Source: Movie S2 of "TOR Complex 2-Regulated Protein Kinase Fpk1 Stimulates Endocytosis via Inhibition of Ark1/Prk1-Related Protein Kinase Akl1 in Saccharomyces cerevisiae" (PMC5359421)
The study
The authors ask whether protein kinase Fpk1, which acts downstream of TORC2-Ypk1 signalling at the plasma membrane, acts on the protein kinase Akl1, and whether this affects actin patch-mediated endocytosis in Saccharomyces cerevisiae.

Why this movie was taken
It is one of a pair of fluorescence movies comparing cells with wild-type Akl1 and cells with Akl1(S960A S1072A), in which the two serines in Fpk1 consensus motifs are changed to alanine. From the file order this is probably the mutant (strain YFR508), but no label confirms it; it could be the wild type (YFR507). Living cells express Sla1-GFP (green, an endocytic protein required for cortical actin assembly at endocytic sites) and Abp1-RFP (red, an actin patch marker). Single merged two-colour panel; filmed at 25°C; 100 frames, frame interval not stated. Scale bar 2 µm.

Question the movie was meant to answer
How do Sla1 and Abp1 patches at the cell cortex behave over time, and how long does each Sla1 patch last?

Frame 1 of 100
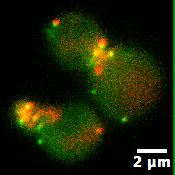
Budding yeast take up plasma membrane through short-lived cortical patches, and these cells are caught with patches at several stages of assembly. In other work Sla1 joins the coat with Pan1 and End3 and lasts about 25-28 s (PMC11451990). Arp2/3-driven actin, marked by Abp1, then assembles briefly and drives the pit inward, and the coat comes off. Akl1 belongs to the Ark1/Prk1 kinase family, which phosphorylates coat proteins such as Pan1; Fpk1 phosphorylates and inhibits it (PMC5618247). An Akl1 lacking the Fpk1 sites might block patch proteins and hold Sla1 at the cortex longer, yet another group found that the same substitutions roughly halved Pan1 and Abp1 residence (PMC6078453). Sla1 lifetime is thus the readout, but its expected direction is not settled, and which allele this is remains unconfirmed.

Endocytosis is polarised toward growth here. The lower cell concentrates overlapping Sla1 and Abp1 in its bud, while the upper pair gathers patches at the mother-daughter junction, suggesting it is probably near cytokinesis. The mother cortices carry only scattered sites: several have Sla1 without evident Abp1, consistent with coats still awaiting actin, and one at the lower mother's far end is mostly Abp1, probably a late site. A single frame cannot show how long any of them has lasted.

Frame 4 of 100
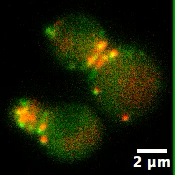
The three isolated Sla1 sites named earlier as coats awaiting actin prove to be just that: each acquires Abp1, so endocytosis is progressing here rather than stalled. The site at the far end of the upper mother gains Abp1 first and is now mostly Abp1, with only a remnant of its Sla1. The one beside the lower cell's neck follows close behind, shifting slightly inward as Abp1 comes to dominate, as expected if Arp2/3 actin is pulling the pit in while the coat dissociates. The third, on the upper mother's flank, waits longest, gaining Abp1 at frames 3-4 on its inner side, though a small channel offset could exaggerate that separation.

The Abp1-rich sites at the lower mother's far end and the upper daughter's tip fade, probably as actin disassembles. Sla1 strengthens beside the latter, suggesting a new coat. These Sla1 patches predate the movie, so their full lifetimes, and hence the allele's effect, cannot be judged from them.

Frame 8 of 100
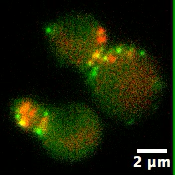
Endocytosis is turning over: finished sites disassemble while new coats form nearby. The upper mother's flank site, which had just recruited Abp1, completes the sequence. Its Sla1 is nearly gone two frames later, and its Abp1 dims and vanishes by now, as expected if the coat falls off before the actin does. The Abp1 sites at that mother's far end and beside the lower neck also disappear, the latter after moving away from the neck.

At the upper junction, a faint Sla1 site on the daughter's edge gains Abp1 and becomes almost purely Abp1 within about three frames. A mother-side patch loses Sla1 as its Abp1 moves roughly 0.4 µm inward, probably on an internalised vesicle.

New Sla1 coats without clear Abp1 appear along the upper mother's shoulder, giving starting points for lifetimes. Sla1 at the daughter's tip persists after a faint neighbouring Abp1 signal fades. Actin steps run quickly here, so any prolonged Sla1 lifetime would probably come from the wait before actin.

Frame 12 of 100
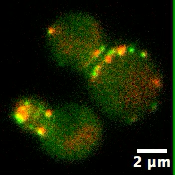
Waiting coats now recruit actin at many sites, supporting the earlier idea that the wait before Abp1 is a long part of each cycle. At the upper daughter's tip, Sla1 stays almost unaccompanied until Abp1 appears at frame 10. By frame 12 Abp1 dominates, but much of the Sla1 is still there and the Abp1 patch has not measurably moved, so the coat is probably only beginning to come off. Both Sla1 sites flanking the lower neck make the same switch, as does a shoulder coat near the upper junction. Its neighbour farther along the shoulder gains only faint Abp1 by frame 12, and Sla1 on the mother's side of the junction still carries little.

Between the shoulder coats, Abp1 at an older site fades while a new Sla1 coat grows beside it, so this cortex is quickly reused.

The tip coat, a compact spot since about frame 4, has lasted at least nine frames and is not finished. Without a frame interval, that cannot be called normal or prolonged, so the allele remains unresolved.

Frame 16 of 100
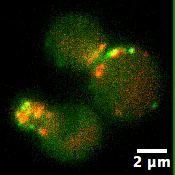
The patches that had just recruited actin now complete the sequence: Sla1 leaves first and Abp1 dims over the next few frames, as expected if the coat is released before actin disassembles. At the upper daughter's tip, Abp1 lasts from frame 10 until it disappears by frame 16. The farther shoulder site loses its Sla1 by frame 15 and keeps only a trace of Abp1. The sites flanking the lower neck turn Abp1-rich and weaken.

At the upper junction, Sla1 coats on both the mother and daughter sides give way to Abp1, while the near-shoulder coat gains strong Abp1 beside an older patch that is fading.

Coats still waiting are the outer shoulder one, which shows only a hint of Abp1 by frame 16, and faint ones at the upper mother's far end and on the lower bud's flank. The wait therefore varies from site to site.

At the farther shoulder, Abp1 lies outside Sla1, so some "inner-side" separation described earlier is probably channel offset. The allele remains unresolved.

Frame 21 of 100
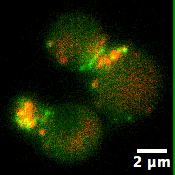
Several waiting coats now move into the actin phase, so sites keep progressing even where the wait was long. At the upper mother's far end, the faint Sla1 coat gains Abp1 at frames 17-18, is almost purely Abp1 by 19, then shifts and nearly disappears by 21. The outer shoulder coat follows the same course slightly ahead of it. The upper daughter's flank also switches from Sla1 to Abp1 by frame 20, and its tip coat acquires Abp1 only at 21.

Waits remain uneven: a coat on the upper mother's flank below the junction becomes clear around frame 18 and already has Abp1 at 21. If these actin phases last the usual 10-15 s, frames are probably a few seconds apart, but that is a guess.

Beside the lower neck, the Abp1 patch vanishes by frame 17 and another appears from about 19, so this is a new event rather than one persistent patch. New Sla1 gathers on the daughter side of the upper junction and at the lower neck, replenishing coats in these polarised zones.

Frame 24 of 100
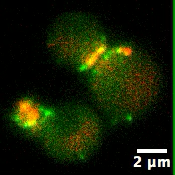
The row of coats that gathered on the daughter side of the upper junction now assembles actin almost together. Abp1 joins the Sla1 band first near one edge of the neck and spreads along it, so by frame 24 the two overlap in a line about 1.5 µm long, with only the opposite edge still Sla1 alone. The shared Sla1 argues for closely packed endocytic sites rather than a contractile ring, probably retrieving membrane at a division site. On the mother side the phase is opposite: strong Abp1 patches disassemble while fresh Sla1 appears, so the two sides are not synchronised.

The upper daughter's tip loses Sla1 by about frame 22 and nearly all Abp1 by 24, only three frames after actin arrived. The outer shoulder coat becomes Abp1-rich just as quickly.

Sla1 at the upper mother's far end and beside the lower neck strengthens without clear Abp1. The far-end coat, seen from about frame 21, is isolated enough to time, though the allele remains unresolved.

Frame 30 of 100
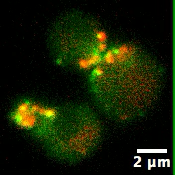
The row of sites on the daughter side of the upper junction finishes its actin phase as a group. By frame 26 its Abp1 has moved off the neck into the daughter and spread out, and by 27 little remains. Movement inward, with no tightening across the neck, further supports a set of endocytic patches over a contractile ring. New Sla1 lines the vacated membrane by frames 26-27 and already carries Abp1 by 28-29, so coats here can wait only a couple of frames, unless overlapping sites mimic this.

The upper mother's far-end coat gives the cleanest timing. Sla1, seen from about frame 21, gains Abp1 at 26-27, dims at 28 and is nearly gone by 29, while Abp1 fades to a trace by 30. That is roughly eight frames of Sla1, close to the earlier tip coat. The lower neck coat waits longer, still holding strong Sla1 after Abp1 joins, though several sites may overlap there. On the upper daughter's flank, faint Sla1 still lacks clear Abp1. The actin phase remains brief at isolated sites, but the allele is still unresolved.

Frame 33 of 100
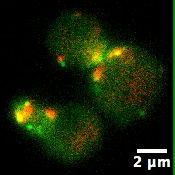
The coat that held on longest beside the lower neck finally completes its sequence: Sla1 and Abp1 overlap through frame 31, then Sla1 declines until Abp1 dominates at 33. Sla1 has been visible there since about frames 21-24, longer than the roughly eight frames of the isolated mother coat, but overlapping sites could inflate that figure.

On the upper daughter's flank, the faint Sla1 coat recruits Abp1 at 31-32 and is almost purely Abp1 by 33, while separate Sla1 beside it, first distinct at about 31, probably marks a second coat. Two Abp1 patches near the neck on the daughter's opposite edge lose their residual Sla1 and move about 0.4 µm away from the neck before almost disappearing, probably as internalised vesicles shed actin.

On the mother side of the junction, a waiting coat gains Abp1 by 32-33 as older actin beside it disperses. Fresh Sla1 strengthens without evident Abp1 on the lower bud's flank and at the upper mother's far end, the latter a good site for timing. The allele remains unresolved.

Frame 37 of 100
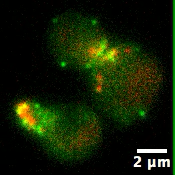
The upper daughter's flank now shows two separate endocytic events. The older site's Abp1 dims to a trace by frame 35 and is gone by 36, while the adjacent Sla1 stays fixed and brightens without Abp1. This supports the earlier second-coat reading: actin at a finishing site does not trigger its neighbour, even a fraction of a micron away; the neighbour also started several frames later.

The lower neck patch, last to lose its Sla1, completes its actin phase and disappears by frame 35. On the upper mother's flank below the junction, a faint Sla1 coat gains Abp1 at 34-35 and is mostly Abp1 by 37, a much shorter wait than the far-end mother coat, which keeps brightening without evident actin. The two isolated waiting coats are now roughly six to seven frames old.

Sla1 also appears on the daughter's two shoulders, so new coats form outside the neck too. At the junction and bud tip, crowded sites keep both proteins present through overlapping turnover. The allele remains unresolved.

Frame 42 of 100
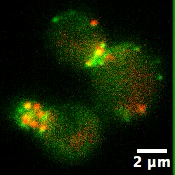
Three isolated coats now pass through the actin step, giving the best Sla1 timings since the earlier far-end coat. On the upper daughter's flank, a trace of Abp1 arrives at frame 38. Abp1 then separates inward from residual Sla1 at 40, stands alone at 41 and is gone by 42. The upper mother's far-end coat, visible since about frames 31-32, waits until 40 and is mostly Abp1 by 42; the daughter's near-neck shoulder coat makes the same switch. Sla1 lasts roughly ten frames at the flank, eleven at the far end and eight at the shoulder, while actin has needed only three or four so far, so most of the lifetime is spent waiting. Without a frame interval, the allele remains unresolved.

At the junction, mother-side actin moves inward and fades as a second row of daughter-side Sla1 builds and gains Abp1 at 41-42, repeating the earlier grouped round. In the lower bud, Abp1 spreads from the tip to sites nearer the neck, several of them formerly Sla1-rich. New Sla1 on the mother's outer flank, clear from about frame 40, starts another timeable event.

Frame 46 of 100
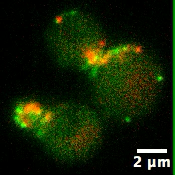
Both sides of the upper junction are now in the actin phase together. On the daughter side, Abp1 spreads along the whole Sla1 row by frame 43, then shifts into the daughter as Sla1 declines, repeating the grouped internalisation seen earlier. The mother-side coats gain Abp1 only one or two frames behind, so the opposite phasing noted at frame 24 was not a fixed alternation between the two cells.

At the upper daughter's tip, a waiting Sla1 coat acquires Abp1 at frame 43, which moves inward by only about 0.1 µm at 45 and dominates by 46; its Sla1 has lasted about ten frames. The coat far along the mother's shoulder makes the same switch. By contrast, the mother's outer-flank coat, clear since about frame 40, brightens but still lacks Abp1 after six frames.

Far-end and daughter-shoulder actin disappears by about frame 45, and new Sla1 strengthens near that far end and beside the junction. In the lower bud, Abp1 fades near the tip while Sla1 coats brighten along it, probably the next round. The allele remains unresolved.

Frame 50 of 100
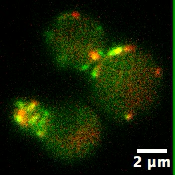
The coats expected to form the next round now proceed into actin assembly. In the lower bud, Sla1 along the tip gains Abp1 at frames 47-48, while the previous round's Abp1 shifts inward and disperses. By 50 fresh Sla1 lines the bud's neck side, some already with Abp1, so this growing membrane keeps several overlapping rounds of uptake going.

The upper mother's outer-flank coat gives another timing: Sla1, clear since about frame 40, recruits Abp1 at 47, and only dim, displaced Abp1 remains by 50. Sla1 lasts roughly ten frames, within the earlier range. The other isolated mother coat waits until 49. At the daughter's tip, a second coat about 1.4 µm from the one that has just finished gains Abp1 at 47, which stands almost alone by 49, so actin timing is again brief.

At the junction, grouped actin clears to one compact patch by 49. Sla1 on both sides of one neck edge persists, mostly still waiting, while the shoulder band gains strong Abp1 at 50. The allele remains unresolved.

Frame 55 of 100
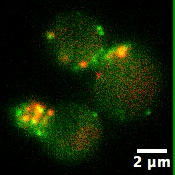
The long-waiting coats at one edge of the upper junction finally enter the actin phase, the mother side first. Its Sla1 gains Abp1 at frames 51-52, leaving Abp1 alone and fading by 54-55; the daughter-side coat follows about two frames later. The two cells thus seem to time internalisation separately even across a shared neck. The mother's shoulder band overlaps both proteins through 52, then contracts to a compact Abp1-rich patch slightly farther inside by 55, with residual Sla1 outside, as expected if several neighbouring pits are internalising.

In the lower bud, Abp1 spreads until it dominates most of the bud by 53-55. A neck-side Sla1 coat makes the switch, while fresh Sla1 appears at the tip.

Isolated coats still differ: one on the daughter's outer flank gains Abp1 only at 55, whereas a pair on its opposite flank has brightened since about 51 without any. New Sla1 sites appear on both mothers from 52-53, giving fresh starting points for lifetimes.

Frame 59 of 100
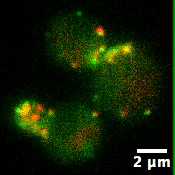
The coats that started the last set of timings now reach the actin phase. On the upper daughter's flank, the paired Sla1 sites, about 0.3 µm apart and seen together since about frames 50-51, also enter it almost together: the one nearer the tip gains Abp1 at 57 and its neighbour at 58. By 59 the first has lost its Sla1 while the second still holds some. Coats of the same age thus keep nearly the same schedule here, which fits each site running its own timed sequence, although a signal shared over this short distance is also possible. On the opposite flank, Abp1 is already dim by 58, three frames after arriving.

The lower mother's isolated coat, present since 51-53, gains Abp1 at 58-59; the upper mother's far-end coat, of similar age, shows only a little. Both therefore wait roughly six to seven frames, within the earlier range.

In the lower bud, the broad Abp1 mass breaks into separate fading patches as tip and neck-side coats recruit actin. Daughter-side Sla1 at the junction strengthens and begins gaining Abp1, while the shoulder band starts another round. New Sla1 appears at the daughter's tip from 57. The allele remains unresolved.

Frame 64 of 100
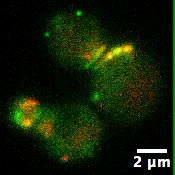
The two mother-cell coats being timed now finish almost together. The upper mother's far-end site switches from Sla1 to nearly pure Abp1 over frames 60-61, and the lower mother's loses its Sla1 by about 61. Both Abp1 signals fade by 62-63. Sla1 thus lasts roughly nine frames at the upper mother's site and ten or eleven at the lower mother's, within the earlier range, mostly before actin. The daughter's remaining flank site clears just as quickly.

Dense zones stay out of step. At the junction, daughter-side coats gain Abp1 at 61, which disperses or moves inward by 64. The mother's shoulder band is mostly Sla1 at 61-62 and recruits Abp1 along its length at 63-64. In the lower bud, a flank coat visible from 60 gains Abp1 by 62, a much shorter wait.

The daughter's tip coat, present since 57, still lacks Abp1; other coats brighten on the daughter's side and the upper mother's flank. On the lower mother's outer edge, Abp1 emerges at 63-64 without a clear preceding Sla1 spot, probably a dim or out-of-focus coat. The allele remains unresolved.

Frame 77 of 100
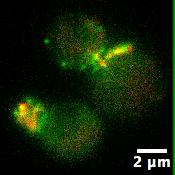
The isolated coats left waiting at frame 64 complete their sequence on separate schedules. The upper daughter's tip coat, present since 57, gains Abp1 at 66, is nearly pure Abp1 by 68 and leaves at most a dim, displaced trace by 71. Sla1 thus lasts roughly eleven to twelve frames, at or slightly above the earlier range. The daughter's side coat recruits Abp1 only at 68, after a similar wait, and the Sla1 visible from 73 lies about 0.5 µm away, so it is a new coat. The upper mother's flank coat, first faint at about 58, also finishes by 71.

Patches now concentrate where growth or division is likely. The lower mother is almost bare by 73, while its bud keeps recruiting Abp1 at tip coats that were mostly Sla1 at 64. At the junction, mother-side Sla1 builds at 68-71, then gains Abp1. Abp1 at the shoulder band's outer end is seen from 68 to 77, longer than any isolated actin phase, so successive overlapping sites are likely. Fresh coats appear on the daughter's lower flank by 77. The allele remains unresolved.

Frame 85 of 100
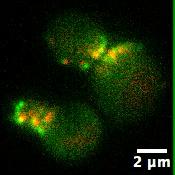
Endocytosis on the upper daughter's outer surface again progresses site by site: three coats that had been waiting at frame 77 each recruit actin on their own schedule. The coat at the daughter's tip stays as Sla1 alone until 82, when Abp1 joins. By 84 Abp1 is dominant, and by 85 only a dim trace remains, about 0.2 µm farther inside, as expected for a coat shed during internalisation. The lower flank coat waits until 84 and is mostly Abp1 by 85. Nearer the neck, Abp1 appears by 82 and separates inward, but strong Sla1 remains, probably a neighbouring coat. The tip coat, seen since 73, lasts about twelve frames and the lower flank coat, faint from 75, about eleven, so both lie toward the long end of the earlier timings.

In the lower bud, Abp1 near the tip disperses and patches now lie closer to the neck. Fresh Sla1 lines the tip, with Abp1 already at one end, while neck-edge Sla1, bright since about 81, still lacks clear Abp1. Along the upper mother's shoulder, Abp1 leaves the outer end and appears nearer the neck, supporting successive sites there. The allele remains unresolved.

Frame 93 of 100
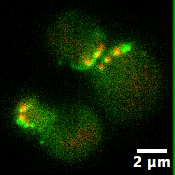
The division plane of the upper pair becomes the main site of membrane uptake. From frames 88-90, Sla1 forms parallel lines on the facing mother and daughter membranes. Abp1 then appears as separate patches along both, while Sla1 at the mother's outer end still waits. Such spacing further supports discrete endocytic sites over a contractile ring, and probably reflects membrane remodelling around cytokinesis.

Beside the daughter's neck, the earlier displaced Abp1 is gone by 86 but Sla1 remains and recruits its own Abp1 at 88-89, supporting the neighbouring-coat reading. A faint, diffuse coat at the daughter's tip, seen from 86, gains weak Abp1 by 90 and is nearly gone by 93; it is so dim that it is probably partly out of focus, and its short life is a poor timing.

In the lower bud, the neck-edge coat, bright since about 81 and faint from about 78, gains Abp1 at 86, is mostly Abp1 by 88 and gone by 92: at least eight frames of Sla1, though crowding blurs its start. As the bud's older actin disperses, patches withdraw to the tip, where fresh Sla1 assembles. The allele remains unresolved.

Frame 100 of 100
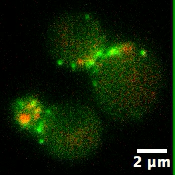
The division plane clears one round of uptake and starts the next. On the mother side, the separate Abp1 patches disperse by about frame 97 while fresh Sla1 fills the vacated membrane. The outer-end coat, still waiting at 93, gains Abp1 by 94-95, is mostly Abp1 by 98 and is fading at 100. On the daughter side, Abp1 near one neck edge moves inward and is lost, while the Sla1 curve at the opposite edge gains it by 97-98, probably as neighbouring sites mature in turn.

In the lower bud, tip coats recruit actin by 95 and leave a compact Abp1 patch farther inside at 100, with new Sla1 near the neck.

The mother's shoulder coat, seen from about 94-95, begins to gain Abp1 only at 100. Isolated coats on the daughter's lower flank and beside the lower neck still lack it after at least seven frames, so the movie cuts them off. Across the movie, most timeable isolated Sla1 patches lasted about 8-12 frames, with a median of ten, of which about six passed before actin. Seconds and allele remain unresolved.

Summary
Budding yeast internalise plasma membrane at short-lived cortical sites. A coat containing Sla1 waits at the membrane until Arp2/3-driven actin, marked by Abp1, assembles and pulls the pit inward, and the coat is then lost. Isolated sites repeat this order throughout the movie: Sla1 alone, Sla1 with Abp1, then Abp1 that fades about four or five frames after it arrived. At isolated sites Abp1 moves inward by only about 0.1-0.2 µm, if at all, before it is lost; a fixed offset of about 0.1 µm between the two channels makes some separations look larger. Examples are the upper mother's far-end coats (frames 21-30, 32-44 and 53-62).

Endocytosis stays polarised. The lower bud runs overlapping rounds of uptake from start to finish, while its mother carries few sites and is almost bare by 73. At the upper mother-daughter junction, rows of Sla1 coats enter the actin phase nearly together around 21-27 and 41-46, and form lines on both facing membranes from 88-90. This probably reflects membrane retrieval around cytokinesis. New coats keep replacing finished ones, and several still await actin at 100, so uptake continues without visible arrest.

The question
The movie shows Sla1 arriving first and staying nearly fixed, Abp1 joining late, and Sla1 leaving before Abp1 at most isolated sites. Twenty-six isolated, complete Sla1 patches lasted a median of ten frames (mostly 8-12), counted while each stayed above a third of its own peak; about six of those frames passed before actin. Good examples are the upper mother's far end (21-28, 32-42), its outer flank (40-49) and the daughter's tip (57-68 and 73-84). Crowded sites could not be timed individually.

The paper's companion movie gives the same answer: 31 isolated patches timed the same way also lasted a median of ten frames, with a six-frame wait. If both movies share a frame interval, which is not stated, Sla1 is not visibly prolonged in this one. Each movie shows only a few cells, so a modest difference could be missed. Other work does not settle the expected direction: the authors' review says Akl1 freed from Fpk1 blocks patch proteins (PMC5618247), whereas another group found that the same alanine substitutions halved Pan1 and Abp1 residence (PMC6078453). The strain and the effect of the Akl1 mutation therefore remain unresolved here.

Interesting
Coats seem to follow their own age rather than their neighbour's state. On the daughter's flank, actin finished at one site while an adjacent coat, which had appeared at about 31, went on waiting until 38. Paired coats born together at 50-51 gained actin within a frame of each other (57-58). Sla1 lifetimes vary by only about 18% around their mean, close to the 20% reported for wild-type yeast (PMC11451990). A coat-intrinsic timer, perhaps set by assembly or phosphorylation, would fit. I am fairly confident of the timing, less so of the cause. Labelled cargo and analog-sensitive Akl1 could test it.

Rows of junction coats recruit actin almost together (21-27, 41-46), although the two cells are not consistently in phase. Shared coat birth times, as in the flank pair, or a local signal could explain this. Confidence is moderate, because crowded patches blur. Faster TIRF or super-resolution tracking with a septin or Myo1 marker, compared with randomised onsets, would test it.

Coats in growth or division zones sometimes seem to wait only a couple of frames (26-29). Isolated coats, however, last about ten frames on both the upper mother and her daughter, and published Sla1 lifetimes differ between the two compartments by only about 3 s (PMC11451990). Overlapping sites therefore probably mimic short waits, rather than polarised membrane maturing coats much faster. Confidence is low; single-patch tracking by region in both strains would test this.

